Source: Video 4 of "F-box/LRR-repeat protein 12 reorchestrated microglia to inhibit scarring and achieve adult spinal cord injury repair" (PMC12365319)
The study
The authors look at mRNA modification and gene expression in the injured mouse spinal cord, pick out Fbxl12, and test what it does in microglia, in culture and in the injured cord.

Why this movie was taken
It is one of four live-cell movies of cultured microglia, comparing wild-type cells (Video 1), cells overexpressing Fbxl12 (Video 2), cells overexpressing a T128A point mutant (Video 3) and cells lacking Fbxl12 (Video 4, this one). The cells are from the mouse microglial line SIM-A9, here Fbxl12 knockout. It is a single greyscale panel that looks like transmitted light with no fluorescent marker; the paper does not describe the optics. The printed clock runs from 0 to 60 min over 144 frames, so about 25 s per frame if evenly spaced. A scale bar is drawn but its length is not given. The substrate and any stimulus are not stated for this movie.

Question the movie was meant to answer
How do microglia without Fbxl12 behave over an hour, in movement and in shape, for comparison with the other three kinds of cell?

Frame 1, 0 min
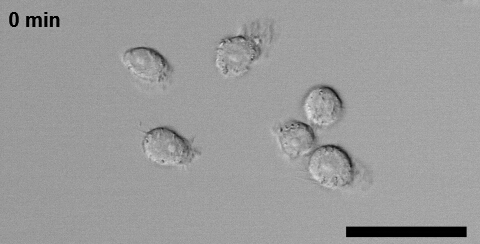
These are six microglia of the SIM-A9 line lacking Fbxl12, which encodes an F-box protein, the subunit that selects targets for an SCF ubiquitin ligase. Microglia are the resident macrophages of the brain and spinal cord. In other work, they move and survey by polymerising actin at the edge into lamellipodia, ruffles and filopodia, gripping the substrate, and pulling the rear in with myosin. The movie asks how much of that behaviour these cells show over an hour without Fbxl12; this movie alone cannot assign a difference to the loss.

At the start the cells are compact, round to oval, with none of the long branched processes of resting microglia in tissue, which is common for this kind of cell in culture. Five carry thin membrane on part of their edge: the upper central cell has a streaked fringe on one side, the lower left oval cell has short spikes, and the lowest of the clustered three has a faint flat sheet. These are probably ruffles, filopodia or retraction fibres, which a single frame cannot separate. The uppermost cell of the cluster is nearly smooth and is probably weakly spread. Granules, likely vesicles, line several cell margins, and a paler round area in some is probably the nucleus. Direction of travel is not yet known.

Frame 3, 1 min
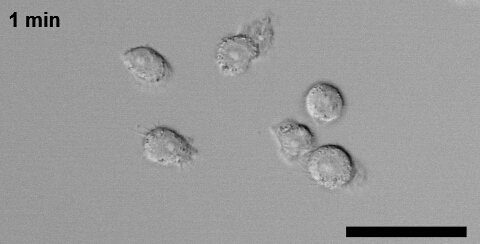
The cells keep remodelling their edges within a minute, so losing Fbxl12 has not stopped protrusion. The middle cell of the cluster pushes out a thin, angular sheet on its side away from the lowest neighbour, and its body shifts slightly that way. This fits a lamellipodium driven by branched actin assembly. The upper central cell's streaked fringe fills into a more continuous lobe while the body barely moves, so this is probably an active ruffling protrusion rather than retraction fibres, though whether it grips is unknown.

Turnover runs the other way too: the lowest clustered cell's flat sheet shrinks, and the upper left cell loses part of its fringe. The lower left cell shows more fine spikes at one end without travelling.

The round uppermost cluster cell shifts about a tenth of its diameter away from the middle cell, widening the gap. With only a small flap on its rear side, it could be crawling or drifting on weak adhesions.

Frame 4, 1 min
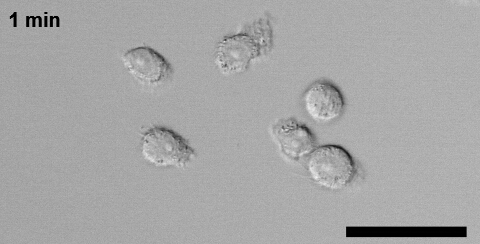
Over less than half a minute the cells mainly reshape their thin edges, and their bodies hardly travel. The upper central cell's lobe becomes a broader, straighter-sided sheet with streaks running outward. The neighbouring cell margin loses its round outline and gains a notch below the lobe, so cytoplasm may be flowing into the protrusion or the cortex there may be flattening. The middle cluster cell's angular sheet becomes a fuller, rough-topped rim facing away from its lowest neighbour, consistent with actin-driven ruffling that persists on one side.

The lower left cell loses most of its long spikes while its body shifts slightly toward that end. Rapid loss fits filopodia being withdrawn, though retraction fibres could also be overtaken or released. The round cluster cell edges a little farther from the middle cell and its rear flap fades, still without an obvious leading sheet.

The small bright spot in several cells may be a nucleolus, with the nucleus being the larger smooth area around it.

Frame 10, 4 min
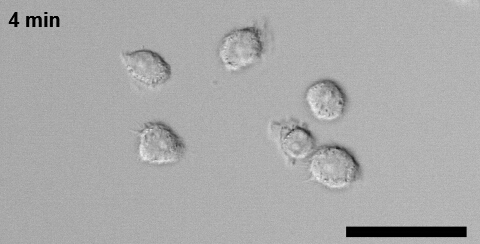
The cells now contract and draw in thin protrusions as well as making them, and a little body movement begins. The upper central cell's broad lobe shrinks over about two minutes while its body rounds up and shifts roughly a tenth to a sixth of its diameter toward it. The outer boundary does not advance; sparse streaks remain there, probably retraction fibres or thin leftover sheet. The lobe may have gripped well enough for myosin tension to pull the body in, but simple retraction with rounding would look similar.

The lower left cell withdraws its tapered end and shifts slightly the other way, where a thin spike now projects, suggesting rear retraction behind a weak new front. The middle cluster cell's body compacts while its rim becomes a ragged sheet, with a second small projection on another side, so its protrusion is less polarised than before. The lowest cell's body widens into the zone of its former sheet. The round cell barely moves.

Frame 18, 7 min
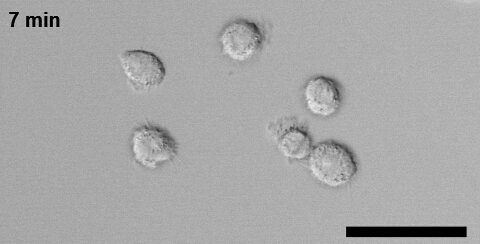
The cells keep rounding up, and two change position modestly, so protrusion and travel remain poorly matched. The upper central cell moves about a fifth of its diameter, mostly in the later part of the interval, while its body compacts and its fringe thins. Its path runs alongside the fringe rather than straight into it, which weakens my earlier idea that the lobe gripped and pulled the body forward. Cortical contraction with uneven adhesion release is as likely.

The lower left cell loses its flat base, becomes rounder and shifts about a seventh of its diameter away from its densely spiked flank. Those trailing spikes are probably retraction fibres, still anchored as the body withdraws; others on an adjacent side could be filopodia.

The middle cell's second projection has largely withdrawn, leaving a broad, ragged rim on one side. Polarity is therefore partly restored, yet the body does not follow, consistent with weak traction. The round cell narrows and edges farther from the middle cell, still without an obvious front.

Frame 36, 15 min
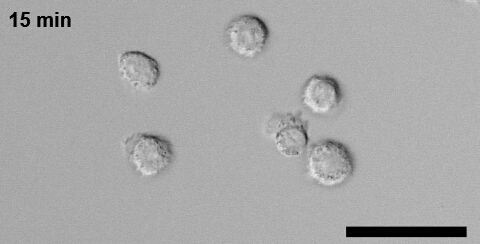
The cells mostly draw in their edges and round up, but the middle cluster cell now follows its own protrusion. Its ragged sheet persists on one side throughout, and in the last two or three minutes the body shifts about a sixth of its diameter toward it, opening a gap from the lowest cell. The sheet's outer edge hardly advances, so myosin is probably pulling the body toward a gripped front; release of the contact between the cells could also contribute. This qualifies my earlier reading of weak traction.

The upper central and lower left cells each move about a fifth of a diameter, mainly before 10 min, then nearly stall. The lower left cell's flank spikes thin out, and a small flap later forms on its trailing side, so its front is not stable.

The round cell is not protrusion-deficient: a ruffle appears on its outer side near 11 min and is gone by 13 min, with no net advance. The upper left cell loses its fringe and pointed end, probably through cortical contraction.

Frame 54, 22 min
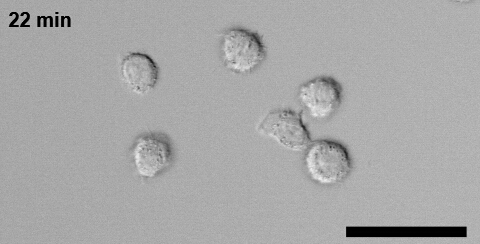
The middle cluster cell spreads along its polarised axis, while the others mostly turn over their edges in place. Its round body loses its sharp boundary with the sheet as body and sheet merge into one flattened, angular shape, mainly after 20 min. The front becomes a smoother, pointed lamella but advances only slightly, and the rear tapers until it again meets the lowest cell, closing the earlier gap. Cytoplasm probably flows into an adherent front while the rear stays held, by the neighbour or the substrate, so the cell stretches more than it travels. My suggestion that releasing that contact let it move forward is now weaker.

The upper central cell resumes travel, moving about a third of its diameter by 20–21 min and then stalling. A brief flank ruffle does not lead it, so cortical contraction or passive displacement is possible; short spikes then ring much of its edge.

The round cell roughens and makes small ruffles late. The lower left cell loses its flap within about a minute and makes almost no net progress.

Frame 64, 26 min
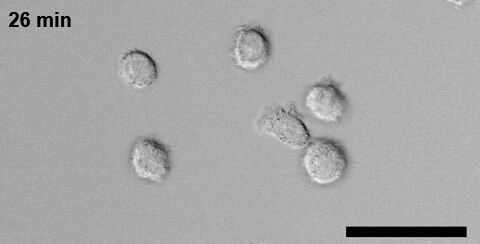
The middle cluster cell holds its polarity but still gains little ground. Around 24–25 min its front broadens into a thin sheet and dark granules, likely vesicles, lie well forward in it, while the rounder body, probably containing the nucleus, stays at the rear beside the lowest cell. This supports cytoplasm entering the front. By 26 min the sheet narrows, its flank turns spiky and the body lengthens, so protrusion and retraction nearly balance. The merging of body and sheet I described was transient.

The upper central cell loses most of its short spikes, compacts and moves about a fifth of its diameter. Near 25 min a very thin sheet fans out on its leading side and largely vanishes within a minute. This weakens a purely passive explanation, although movement began before the sheet was clear and continued as it faded.

The round cell ruffles strongly near 23 min and almost reaches the middle cell, then smooths on that side and withdraws. Contact-induced retraction is possible, but touching is not resolved.

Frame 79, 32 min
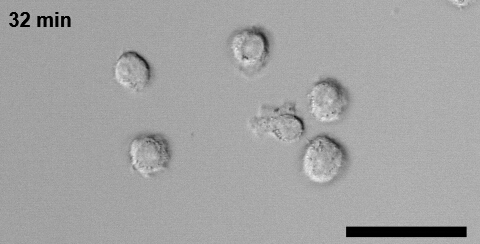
The middle cluster cell now detaches from its lowest neighbour, but its rear shortens more than its front advances. From about 28 min the rear withdraws and a clear gap opens. By 30 min the body has re-formed as a compact, sharply bounded oval beside a thin, granular sheet, whose tip gains about a fifth of a cell diameter. Myosin tension probably pulled the rear free while the front stayed attached; the sheet then becomes ragged and two-lobed. The release supports the neighbour contact as one of the rear anchors, though a loosened substrate grip would look the same.

The other cells move their protrusions around the edge without keeping a front. The upper central cell stalls as its ruffles shift from one flank, through brief spikes, to a thin sheet on the side facing the middle cell. The round cell fans out a sheet away from the middle cell near 28 min and loses it by 32 min with little displacement. The lower left cell shifts early, partly returns, then forms a new flap. Actin assembly is therefore active, but polarity is short-lived.

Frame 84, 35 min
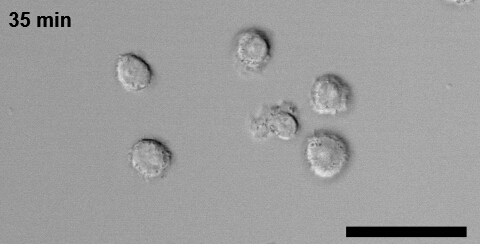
The middle cluster cell's body keeps closing on its protrusion while the front gains nothing. The two-lobed, granular sheet persists but its tip pulls back slightly by 35 min, and the body moves about a seventh of its diameter toward it. This fits continued myosin pulling against an attached but no longer growing front. The cell therefore shortens more than it migrates.

The lowest cell, quiet until now, becomes active. It raises spikes and a small ruffle on the edge facing the space its neighbour left, with granules gathered behind. Loss of contact may have freed this edge to protrude. The body does not follow it, however: by 34 min it shifts about an eighth of its diameter toward the round cell, not into the vacated space, so one event cannot show what guides it.

The round cell's ruffles move from its outer side to the side facing the middle cell, then form a square-edged flap facing the lowest cell. Its body moves about an eighth of its diameter the opposite way, so that late flap is not leading it; because the lowest cell moves equally in the same direction, the distance between the two barely changes. The upper central cell's sheet and the lower left cell's flap mostly shrink, again without sustained fronts.

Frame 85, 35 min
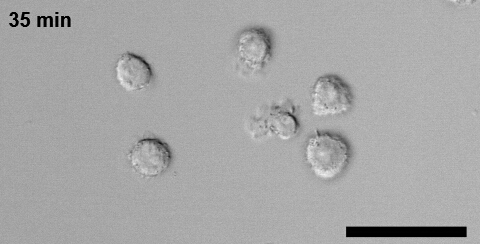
The cells renew protrusions within less than a minute while their bodies stay nearly in place. The round cell's flap facing the lowest cell widens into a broad, straight base, and its outline becomes dome-shaped. Dark granules now lie just behind that base, so the flap is becoming part of a wider spread edge, probably through branched actin assembly with cytoplasm following. The body moves only very slightly that way, too little to call migration.

The lowest cell raises one distinct spike on its edge facing the gap, probably a filopodium. It does not visibly touch either neighbour, so sensing or contact is unproven.

The middle cell's front regains a little ground as a faint, thin margin while its body holds still, so the front I described as no longer growing can still extend. The upper central cell's thin fringe spreads again toward the middle cell as its body narrows slightly. The lower left cell instead withdraws remaining flank projections and rounds up, so edge turnover remains unsynchronised between cells.

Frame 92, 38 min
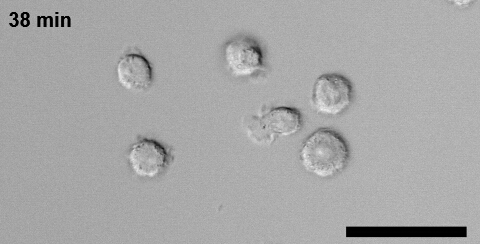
The upper central cell now makes one of its faster moves, about a third of its diameter, mostly after 37 min and largely sideways to its former fringe. That fringe withdraws first, so it did not become the front. A smooth, granule-poor lobe then bulges on the leading side while a wisp trails behind. This suggests contraction driving cytoplasm forward as the rear peels off, although a thick lamellipodium or bleb could look similar.

The middle cell lengthens again: its upper projections withdraw, its body becomes oval, and its front fans into a clearer sheet with small spikes. Granules gather at the sheet's base, so the sheet can renew without the body following.

The lowest cell loses its spike within about a minute, then edges slightly toward the gap while its size stays nearly constant, so any spreading there is small. The round cell's broad base did not last, contrary to what I expected: it rounds up after a thin sheet appears on another side near 37 min and vanishes. The lower left cell contracts while a flap forms on its outer flank.

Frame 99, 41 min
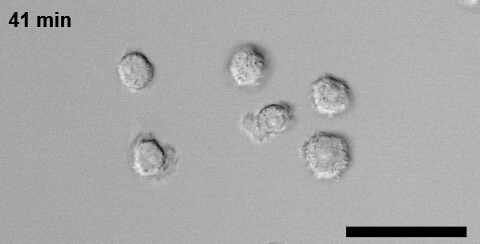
The middle cluster cell moves its body forward in one step while its front stays nearly fixed. Until 39 min its sheet narrows and loses a flank, then by 40 min the rear withdraws and the body rounds up about a quarter of its length closer to the sheet. Stored myosin tension probably released a rear adhesion. A small ruffle then forms at the rear, so polarity is again challenged.

The lower left cell, which I described as contracting, first withdraws its flap, then from about 39 min extends thin fibres and veils that become a faint skirt around several sides. The body compacts but barely moves, consistent with actin-driven spreading without a chosen front.

The upper central cell moves about a quarter of its diameter toward the middle cell, away from its smooth lobe, which fills with granules. That lobe was therefore not a lasting front, and the wisp I called trailing vanishes on the new leading side.

The round and lowest cells raise short spikes along much of their edges with little displacement.

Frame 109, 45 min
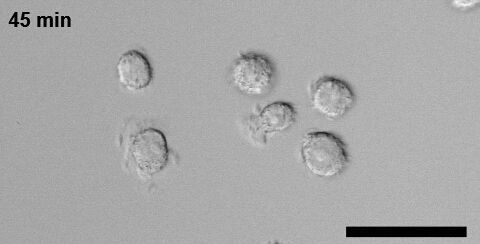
The lower left cell puts out the most protrusion of the interval, but around most of its edge rather than one front. Its skirt breaks into radiating fibres and veils by 43 min, with one long thin fibre at 44 min, probably a filopodium or retraction fibre. The body then widens and shifts about a sixth of its diameter toward the upper left cell, as the skirt turns patchy. Spreading into freshly extended membrane fits, but a changing grip could also do this.

The middle cell's granular sheet broadens near 43 min, then thins and becomes ragged. Its tip holds while the body slips back about a tenth of its diameter, so the forward step has partly reversed, perhaps because tension relaxed. Near 45 min its rear shows fine threads reaching into the gap toward the round cell; whether they are outgrowths or membrane left attached cannot yet be told.

The upper central cell moves about a fifth of its diameter toward the middle cell. Its blurred halo suggests it sits high and loosely attached, so drift contributes plausibly; its brief side flap does not lead.

The lowest cell's spikes give way to a smoother edge and a thin sheet facing the middle cell, largely withdrawn by 45 min. The round cell ends with a small flap and almost no travel.

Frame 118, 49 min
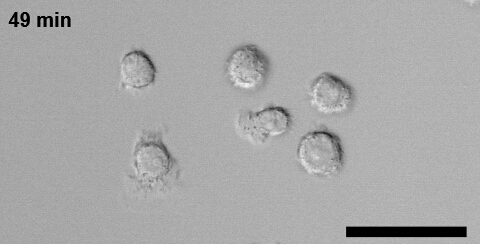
The lower left cell now shows the clearest protrusion-then-travel sequence of the movie. Between 46 and 47 min its skirt concentrates into a looped veil, then a broad thin sheet, on the side away from the upper left cell. The body follows about a quarter of its diameter, mostly at 47–49 min, reversing its previous shift. It rounds up and leaves dense streaks on the opposite side, probably retraction fibres. Actin assembly likely built an adherent front before myosin drew the body in, so its grip was strong enough for a short step.

The middle cell's body moves about a sixth of its length back toward its granular sheet, regaining the ground it lost. The fine threads at its rear persist until about 48 min and spread as a fan, some across the gap to the round cell and others toward open substrate near the lowest cell. A fan left behind as the body moves away suits retraction fibres better than a bridge aimed at one neighbour, although filopodia are not excluded.

The upper central cell moves about a quarter of its diameter away from the middle cell by 46–47 min, without a resolved front. Its blur and reversal keep loose attachment plausible; spikes appear only afterwards. The lowest cell swaps outer-edge spikes for a small ruffle facing the round cell.

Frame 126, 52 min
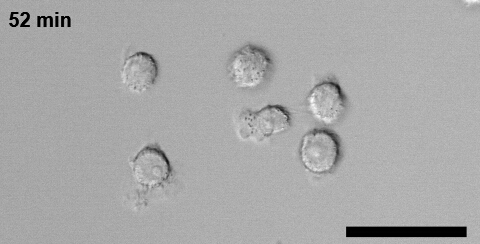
The lower left cell takes a second short step in the same direction, now probably driven by its rear letting go. Its front sheet reaches farthest near 50 min, then its edge curls into loops and collapses to a ragged remnant, as lamellipodia do when they lift off and ruffle back. Only after 51 min, as the streaks behind it disappear, does the body move about a sixth of its diameter and round up. This supports those streaks being retraction fibres, but the front, which I called adherent, did not hold for long.

The round cell moves about a fifth of its diameter toward the lowest cell, mostly before 51 min, narrowing the gap between them while the lowest cell stays nearly in place. A veil and then spikes appear on the round cell's trailing side with no clear front, so rear contraction is likely and drift possible. Fine threads again span to the middle cell from about 51 min, whose body stays put while granules gather in its sheet.

The upper central cell's flank ruffle comes and mostly goes without travel.

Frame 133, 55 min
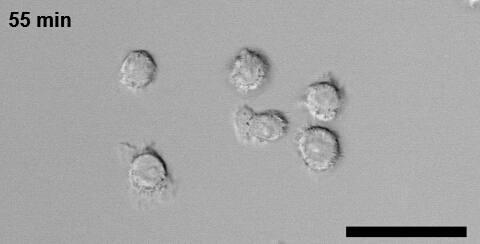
The lower left cell rebuilds protrusion on the side where its front had collapsed, so that side keeps its polarity even though no single sheet lasts. The ragged remnant reopens as a looped veil near 53 min, then breaks into a skirt of streaks by 54 min, probably renewed actin assembly followed by folding and retraction. The body moves only about a tenth of its diameter that way, and at 55 min a thin, bent process appears near the opposite end, either a new filopodium or a retraction fibre.

The middle cell's granular sheet first broadens and partly merges with the body. Late in the interval the body becomes a distinct oval again, shifting about a sixth of its length obliquely, while the sheet narrows into a band across the front. Its rear threads cross to the round cell until about 54–55 min, then fade, while others slant toward the lowest cell; tether release may have helped the shift, but contraction alone would suffice.

The lowest cell moves about a tenth of its diameter toward the round cell after 53 min without growing, and their edges come close to touching. Its only clear protrusion is a small looped ruffle facing the middle cell, so that ruffle does not lead it. The round and upper central cells rework short spikes with little travel.

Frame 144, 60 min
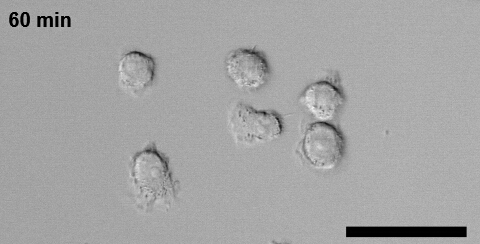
The lower left and middle cells end the hour by flattening into their own fronts, stretching more than they travel. The lower left cell withdraws its bent process and, near 57 min, throws veils around several sides. From 58–59 min protrusion concentrates again on its established front, which extends a ragged, looped sheet. The body then lengthens into it by about a third and granules lie well forward, while the rear barely moves, so cytoplasm probably enters gripped membrane before the rear lets go.

The middle cell's body boundary fades as it merges with its sheet. Front and rear both shift about a tenth of its length, a small coordinated step. Threads reappear at its rear, first slanting toward the lowest cell and later toward the round cell, where the last ones seem to stop short. They follow the rear rather than one partner, which again suits retraction fibres more than a stable bridge.

The lowest cell slides less than a tenth of its diameter, mostly sideways beside the round cell, while a faint veil opens on its flank facing away from that slide. The upper central cell moves about a sixth of its diameter and returns; the round cell shows little net travel.

These knockout cells thus keep protruding and contracting, but mostly with small, interrupted displacement; whether Fbxl12 loss causes this cannot be read from these cells alone.

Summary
SIM-A9 microglia lacking Fbxl12 continually extend and withdraw thin membrane, probably by actin assembly and myosin contraction, but only some of this work becomes travel. At 0 min they are compact, with fringes and spikes; by 7–15 min most have rounded up. The middle cluster cell keeps a granular sheet on one side. It stretches from 20 min and separates from the lowest cell at 28–32 min. Its body then closes on the sheet in steps, one near 40 min that partly reverses by 45 min.

The lower left cell changes fronts until about 41 min and spreads a skirt around most of its edge by 45 min. It then concentrates protrusion on one side, steps that way at 47–49 and after 51 min, and stretches into its front by 60 min. The upper central cell moves in bursts that reverse, usually without a leading sheet, so drift remains possible. The round and lowest cells ruffle, make spikes and end close together, after the round cell moves in at 49–51 min and the lowest at 53–55 min. The upper left cell is the quietest.

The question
The movie answers partly. Without Fbxl12, these cells stay mostly round to oval, unbranched and active at their edges. Comparing 0 and 60 min, net displacement is under a fifth of a cell diameter (round cell), about a quarter to two fifths (upper left, lowest and upper central cells), about two thirds (lower left) and roughly one (middle). The 35 and 45 min frames show sheets or skirts beside compact bodies; at 60 min the middle and lower left cells are elongated. Protrusion and short steps therefore persist without Fbxl12.

The companion movies do not show that these cells are less mobile. Wild-type cells (Video 1, 30 min) are also compact and ruffling; the four that can be followed separately end within about a tenth to a quarter of a diameter of their start, against about a tenth to a half here over the same time. T128A cells (Video 3, 58 min) cover a tenth to one diameter, as here. In the Fbxl12-overexpressing movie (Video 2, 30 min), one cell travels several diameters and leaves the field, staying round with no broad sheet, and another blurs out of focus near 20 min, so loose attachment or flow may move them. With four to six cells per movie, unequal durations and an unstated scale, no effect of Fbxl12 on speed can be claimed.

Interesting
First, the middle cell's body and front advance at different times, with granules often filling the sheet before the body follows. Adhesion release may limit travel. I am fairly sure of the mismatch, not the cause. Imaging paxillin and F-actin, with traction-force measurement and mild myosin inhibition, would test it.

Second, from about 45 min fine threads appear on and off at the middle cell's rear until the end. Some cross toward the round cell and others fan toward the lowest cell or open substrate. The fan at a receding rear favours retraction fibres; filopodia or membrane nanotubes remain possible. I am moderately sure of the threads but unsure any joins two cells. Membrane dye in one cell, three-dimensional imaging and laser cutting would test connection and tension.

Third, the lowest cell raises spikes facing the vacated space after the middle cell leaves (32–35 min), yet its body moves toward the round cell then and again at 53–55 min, ending near or touching it. Contact may suppress protrusion locally, but the travel does not follow the freed edge, so this is weakly supported. Repeatedly separating paired cells, with isolated cells as controls, would test it.

